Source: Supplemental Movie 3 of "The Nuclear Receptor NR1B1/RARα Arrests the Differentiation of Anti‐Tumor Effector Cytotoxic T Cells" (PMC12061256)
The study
The authors compare mouse CD8 T cells that are normal (WT), lack RARα (RARα-KO) or over-express it (RARα-TG), and test how they act against tumours. For this assay the T cells carry a chimeric antigen receptor (CAR) against human CD19.

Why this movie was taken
It is one of eight movies of the live-cell killing assay. Mouse tumour cells expressing human CD19 (B16 melanoma or MC38 colon carcinoma) were seeded a day earlier, then CAR-T cells were added at various ratios. The caption does not say which tumour line, T cell genotype or ratio this file shows, or whether it is a control well. Single panel: grey is transmitted light, 10x objective. A Caspase-3/7 reagent marks dying cells; magenta is most likely the software mask of caspase-positive objects, with a 150 µm² size cut-off to exclude dead T cells. About one image per hour; printed clock 0 to 2 days. Field 1.75 x 1.29 mm; scale bar 400 µm.

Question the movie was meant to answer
Do caspase-positive cells appear in this well, when, where and how many, and how does the culture change over time?

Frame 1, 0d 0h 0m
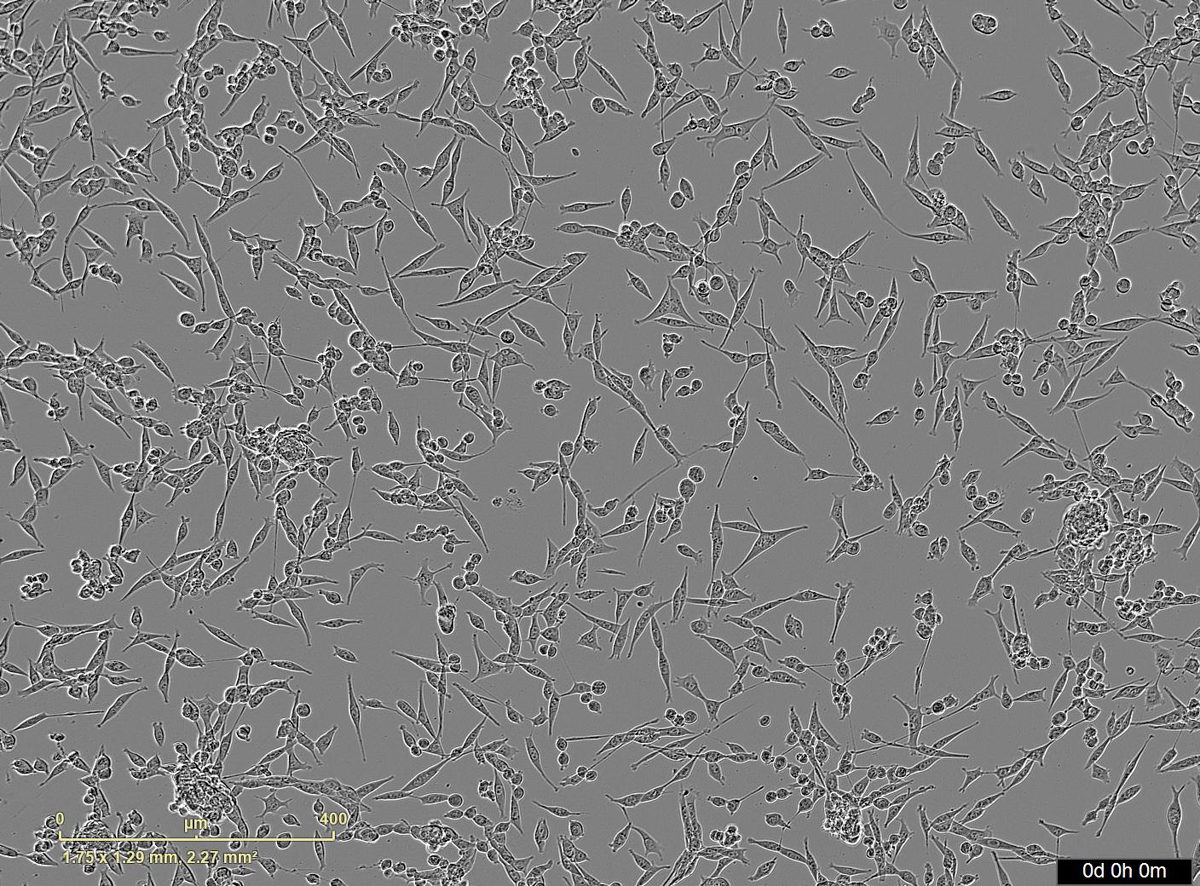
The adherent cells are mouse tumour cells carrying human CD19, spread on the plastic a day after seeding. They are alive and well attached: most are spindle-shaped or multipolar with long thin processes, many with a visible nucleus, and bare substrate remains between them for migration and division. The elongated, dendritic form fits B16 melanoma better than MC38, which usually grows in more epithelial islands, but shape alone does not settle it. Some cells pile into multicellular clumps, and others are round, probably dividing or not yet spread.

In this assay, a CAR-T cell that binds CD19 should form a synapse and deliver perforin and granzymes, which drive the target into caspase-3/7 activation, rounding and detachment. The wider study asks whether RARα levels in the T cell alter that killing.

No caspase-positive object is marked at the start. That does not prove that no cell is dying: the caspase reagent may not be in the well yet, and the mask would miss small or weakly positive cells. T cells should be small and round, around 10 µm. I see no dense population of such cells, and most round cells here look larger, so few or no T cells may be present. A low ratio or a tumour-only control both remain possible.

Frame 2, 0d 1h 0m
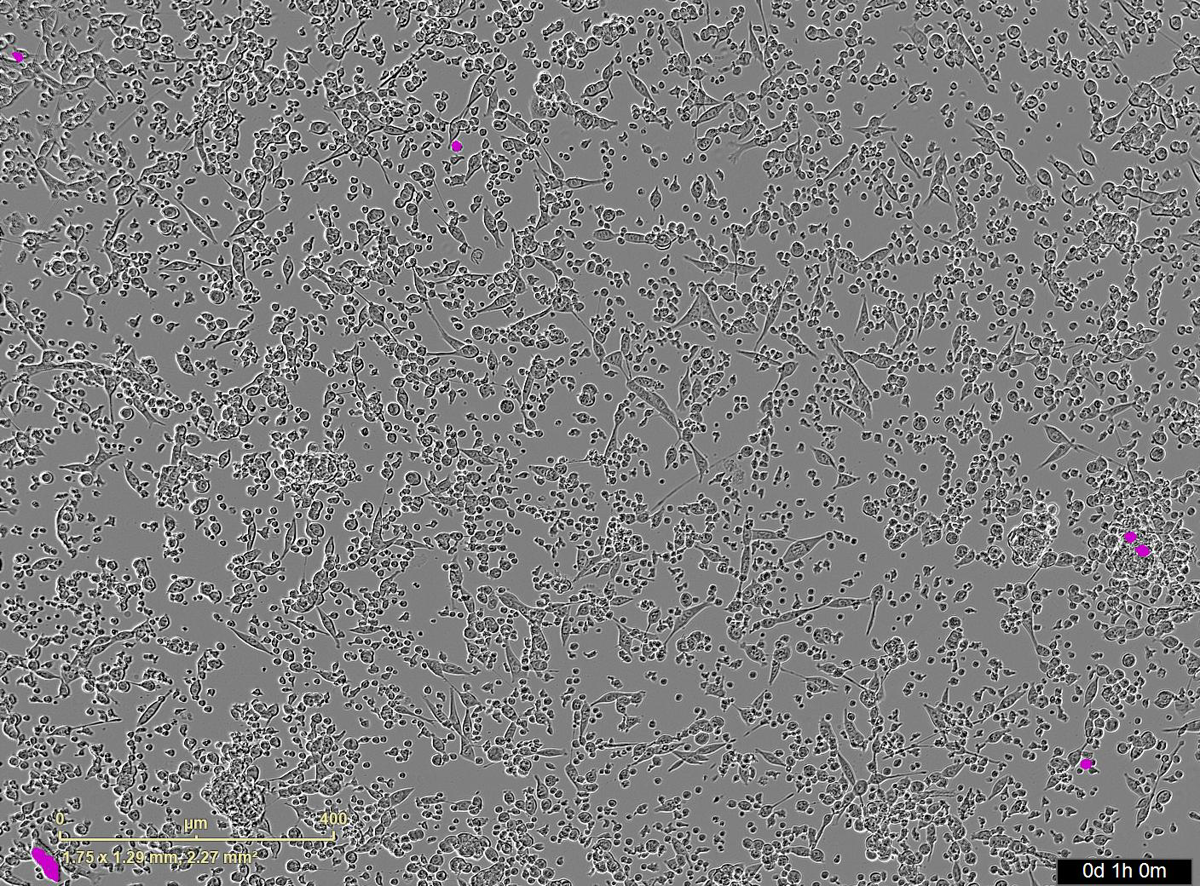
T cells have now entered the well in large numbers. Well over a thousand small, round to slightly polarised cells, about 10 µm across, lie between the tumour cells and against their bodies and clumps, so this is not a tumour-only control, and the first frame must predate T cell addition. They clearly outnumber the tumour cells, which suggests a fairly high ratio. An untransduced T cell control remains possible.

Many tumour cells have lost their long processes and become short or round, though some spindle cells remain. Disturbance from adding cells and medium is the best explanation, because similar tumour cells in a well of this assay without visible T cells also shorten and round up within the same hour.

About six caspase-3/7-positive objects are marked, two of them in a tumour clump and one large enough to be a spread tumour cell or merged neighbours. The well without T cells shows about five at this time, so these are mostly background: cells already dying, newly reported if the reagent arrived with the T cells. Granzymes can act fast, but killing cannot yet be told from that background.

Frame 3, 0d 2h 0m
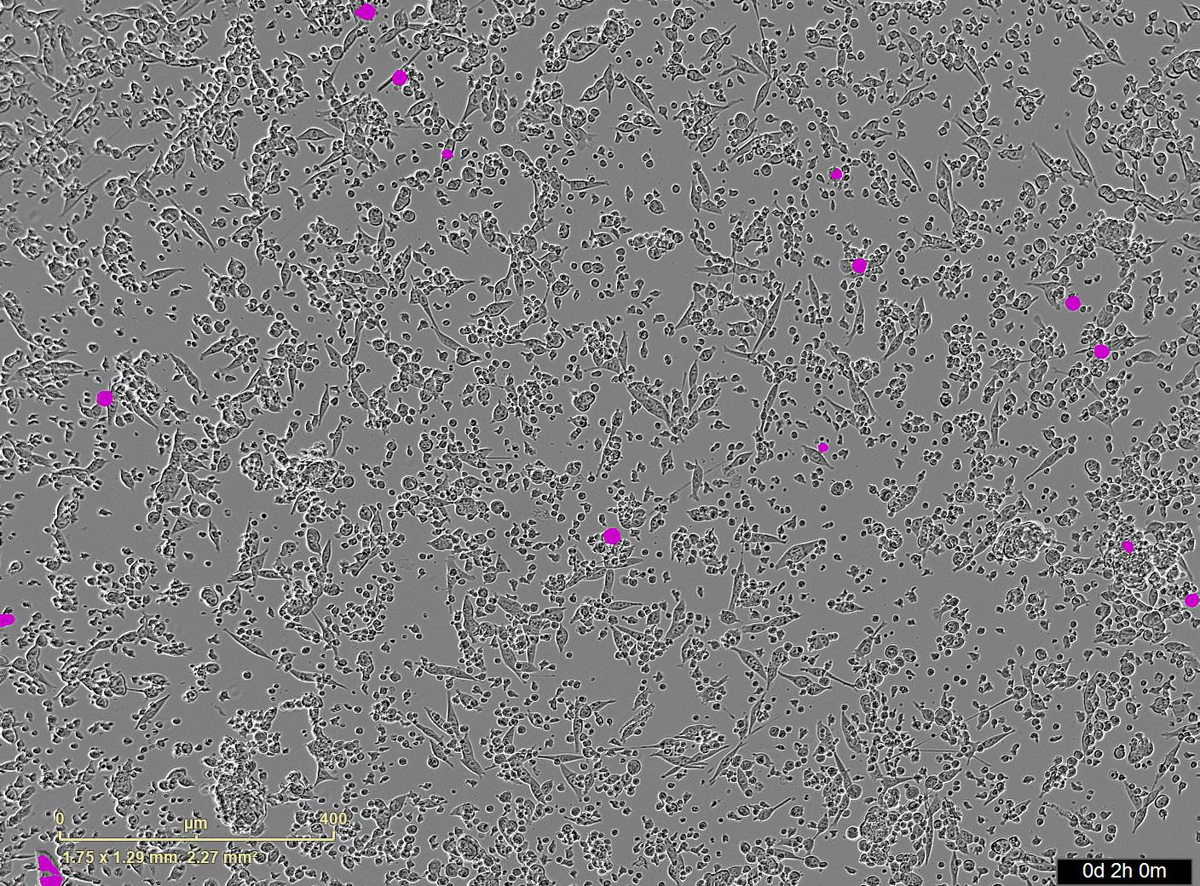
T cells are gathering on the tumour cells and on one another. Many that lay scattered an hour ago now sit in compact groups, often packed around a larger tumour cell, leaving more bare substrate between groups. This fits CAR binding to CD19, with integrin adhesion probably stabilising the contacts. Activated T cells also cluster with each other, so not every group need contain a target.

Caspase-3/7-positive objects have risen from about six to about 14, and they are spread across the well. Several are compact and about 20 µm wide, the size of a rounded tumour cell, and some lie within T cell groups. That strengthens the case for early granzyme-driven killing, although contact alone does not prove which T cell caused a death. The smallest marks, near the size cut-off, could be dying T cells.

Killing is still limited: most tumour cells are unmarked, and many remain spindle-shaped and attached.

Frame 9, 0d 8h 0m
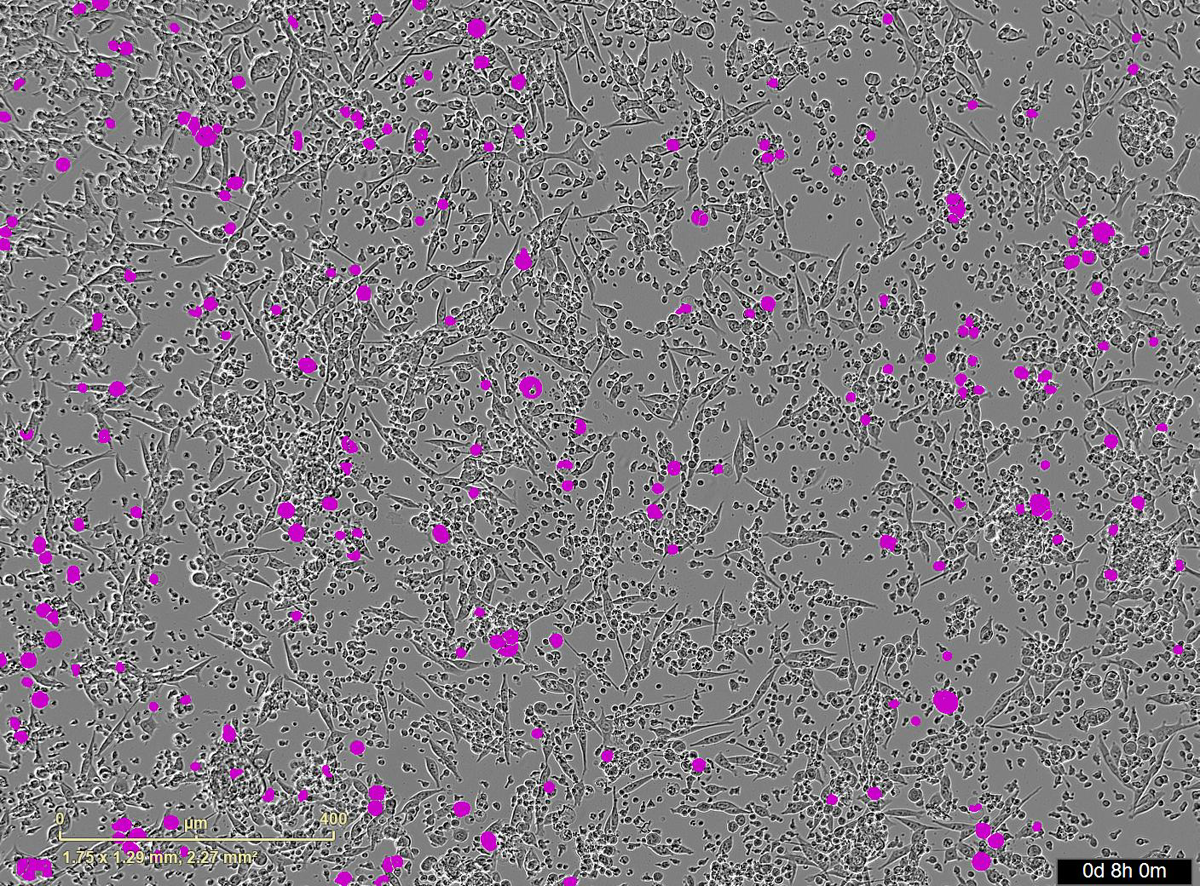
Killing now builds steadily. Caspase-3/7-positive objects climb from about 14 to roughly 175, with no sudden burst, and they appear throughout the well. A well of this assay without visible T cells has only about seven at this time, so nearly all these deaths depend on the added T cells. This fits many independent T cell–target encounters, with granzyme delivery and caspase activation starting at different times. Several positives lie together in tumour clumps and T cell groups, perhaps because one target receives several hits or T cells move on to neighbours. Marks 20-35 µm across are probably tumour cells or merged neighbours, but many sit near the roughly 14 µm cut-off and could be dying T cells or fragments.

Most tumour cells are nevertheless unmarked, and they have spread again into long spindles with thin processes, forming a denser network than at 2 h. The early retraction was therefore largely reversible, as expected of a disturbance and not of lethal attack. Killing has not yet thinned the tumour layer, and T cells remain abundant among the survivors.

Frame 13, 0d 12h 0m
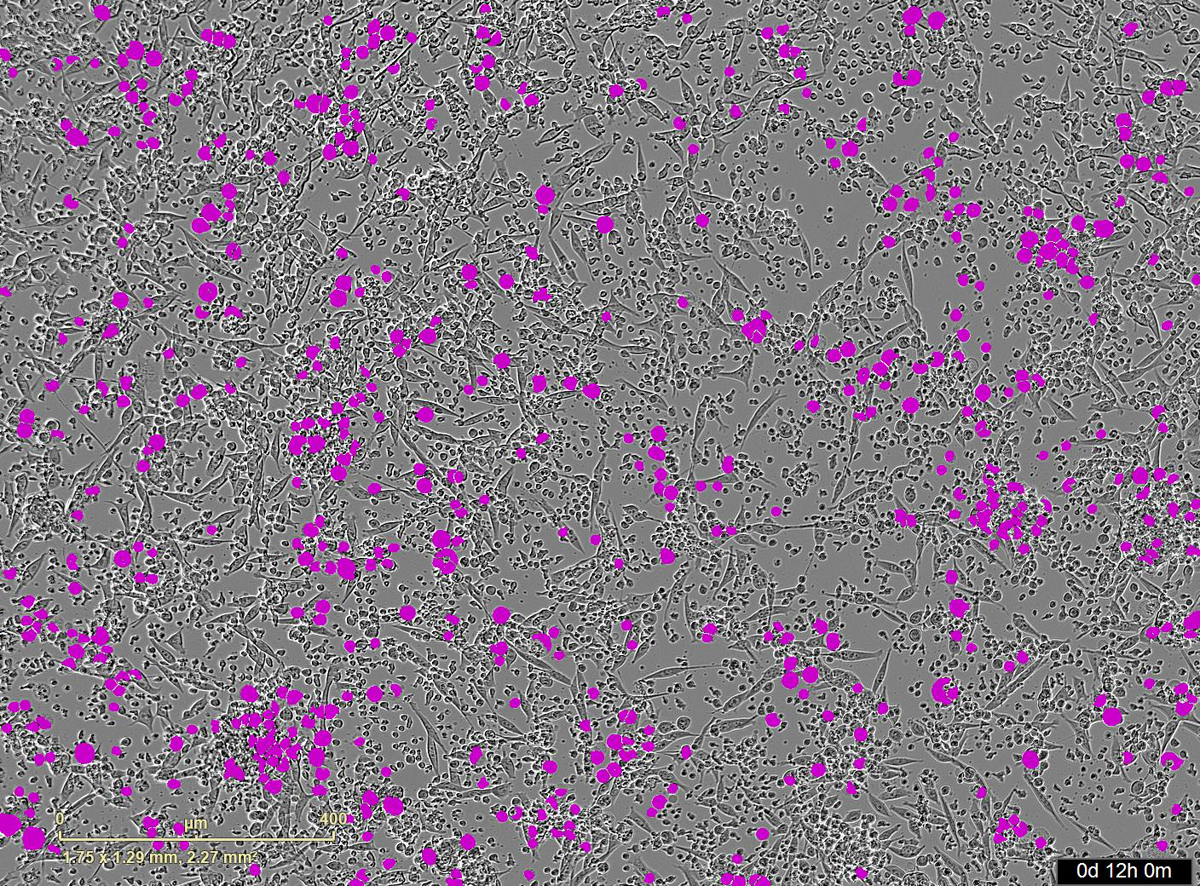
Killing is speeding up and concentrating in hot spots. Caspase-3/7-positive objects rise from about 175 to roughly 400, gaining about 57 per hour against 27 between 2 and 8 h, while a well without visible T cells still has only about six. The large clump at the lower left goes from a few positives to several dozen, and the clumps toward the right edge fill in similarly. Dense T cells there probably give each target repeated hits: in other work most single T cell contacts with B16F10 cells were survived, and death came from several hits adding up (PMC8410835). Cytokines such as IFN-γ could add to this, but are not visible. Another compact clump near the left edge stays almost unmarked, so crowding alone does not bring death.

Many marks are only 14-20 µm, so some may be T cells dying in these clusters, for example from activation-induced death. Some earlier positives also vanish, probably by detaching or losing signal, so the count is not cumulative.

Most spindle-shaped tumour cells still survive, unmarked and spread, and the layer is not clearly thinned.

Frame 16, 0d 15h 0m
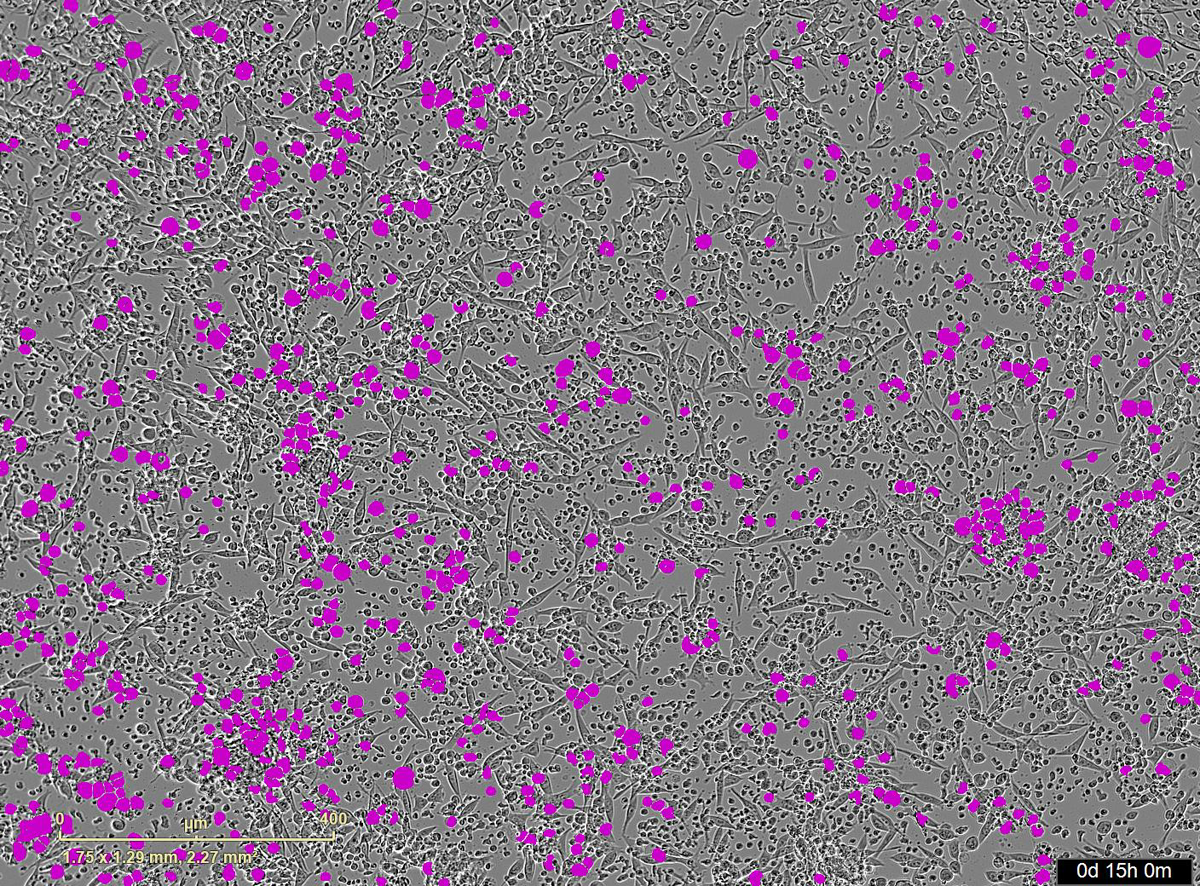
Killing continues, but the net rise has slowed: caspase-3/7-positive objects go from about 400 to nearly 490, about 27 per hour, half the gain before 12 h. Individual marks turn over from hour to hour, so new deaths are probably being offset by dead cells that detach, fragment or lose signal. A lower death rate is also possible, and the count cannot separate the two.

The large lower-left clump and the one toward the right edge remain hot spots, and positives now also crowd together near the lower-left corner. The nearly unmarked clump at the left edge has loosened without a matching wave of positives. It may therefore have been a transient T cell cluster, rather than resistant tumour cells as its crowding might have suggested.

Small round cells are becoming more numerous, by roughly a fifth since 12 h, so T cells may be dividing, although rounding of cells already there would look similar. Many unmarked spindle cells remain spread throughout the well, and bare substrate is still shrinking. Division and spreading of survivors, with the growing T cell crowd, probably more than offset the losses.

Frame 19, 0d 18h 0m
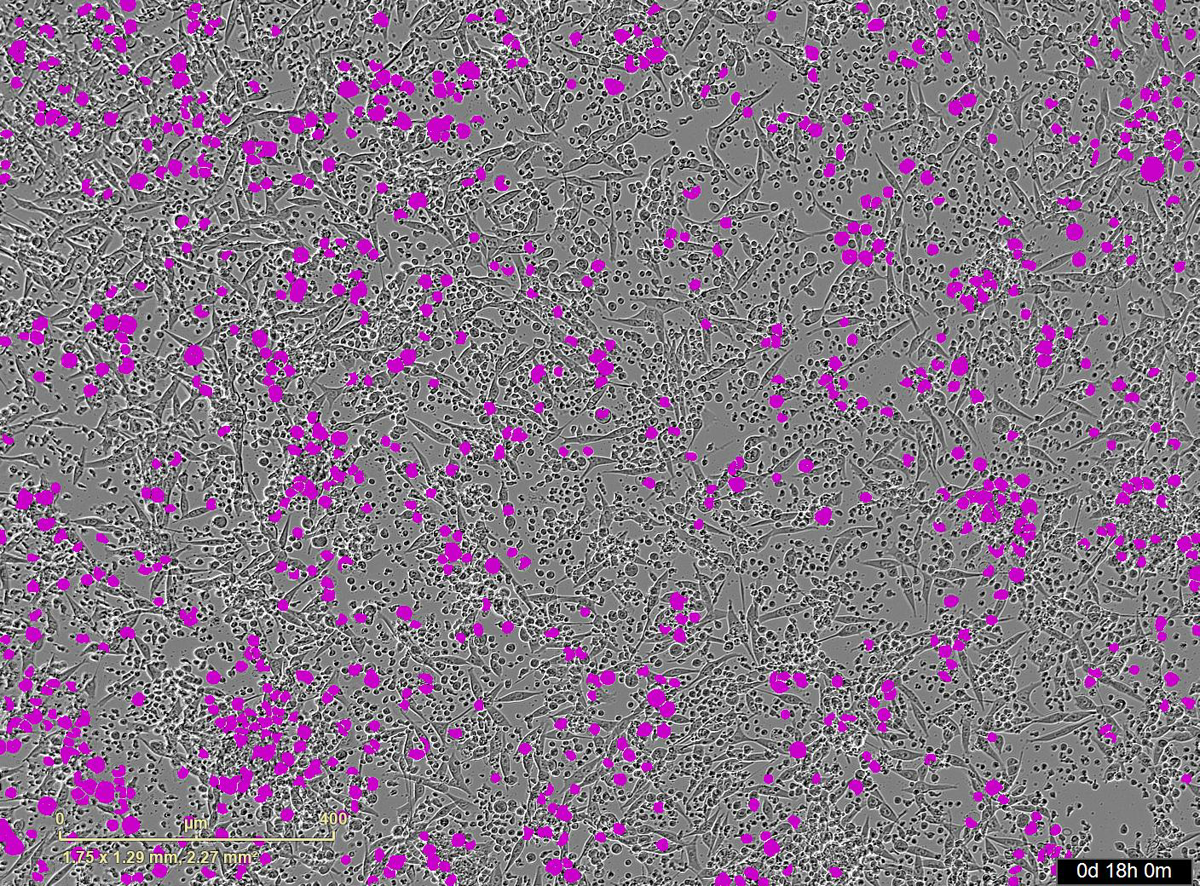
Caspase activation is still rising, but slowly: positive objects go from about 490 to 540 in three hours, a gain of some 17 per hour against 27 before. Only about four in ten marks lie in the same place an hour later. New deaths are therefore probably only slightly ahead of dead cells that detach, break up or lose signal, although some apparent turnover is just cells moving.

The large lower-left clump remains a hot spot throughout, so it is probably still supplying targets, or still accumulating dying T cells. The compact positive group toward the right loosens by 17-18 h, its marks spreading into a broader, elongated patch, as expected if dead cells lose adhesion and T cells disperse. Elsewhere, T cell groups form and dissolve, some with few positives, which supports the view that clusters are often transient and not always killing sites.

Unmarked spindle cells still cover much of the well, and small round cells keep increasing, so gaps on the left are filling in. Survivors are probably migrating and dividing fast enough to offset losses, so killing at this pace is not clearing the layer.

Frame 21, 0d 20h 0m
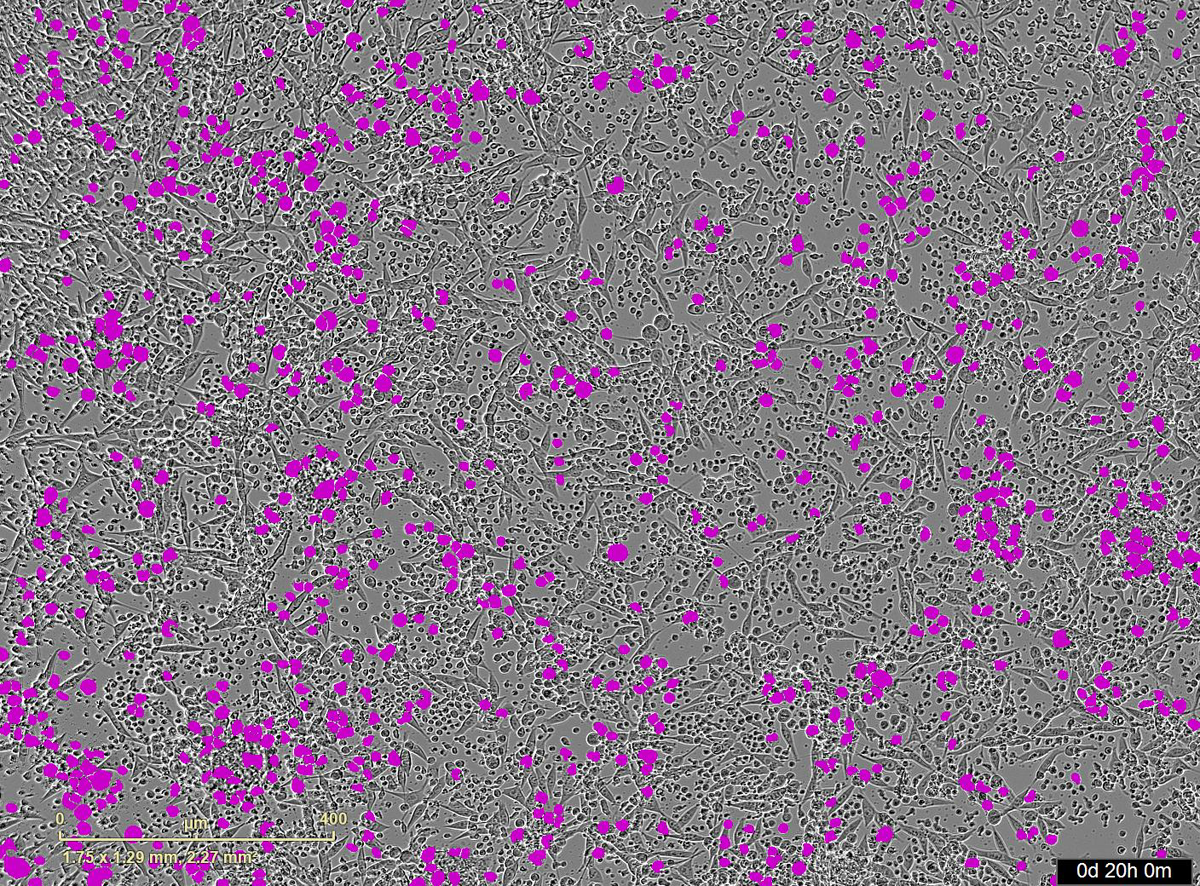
Caspase activation keeps creeping up: positive objects rise from about 540 to 585 in two hours. Most individual marks still change place or vanish each hour, so new caspase activation is probably running a little ahead of loss or fading of dead cells.

Death is shifting locally. Positives gather more tightly around a T cell-rich cluster near the right edge, and a smaller cluster left of centre gains positives, including over its core by 20 h. T cells are probably regrouping around targets there, though activated T cells dying in the clusters could add to the marks. The large lower-left hot spot holds about as densely as before. The group on the right that I described as dispersing is still a dense positive patch, so its loosening at 17-18 h was only a temporary rearrangement.

Unmarked spindle cells remain spread between these sites and form dense, aligned sheets toward the upper left. Many tumour cells are therefore still escaping death despite abundant T cells nearby; whether through limited recognition, resistance or too few effective hits cannot be told here.

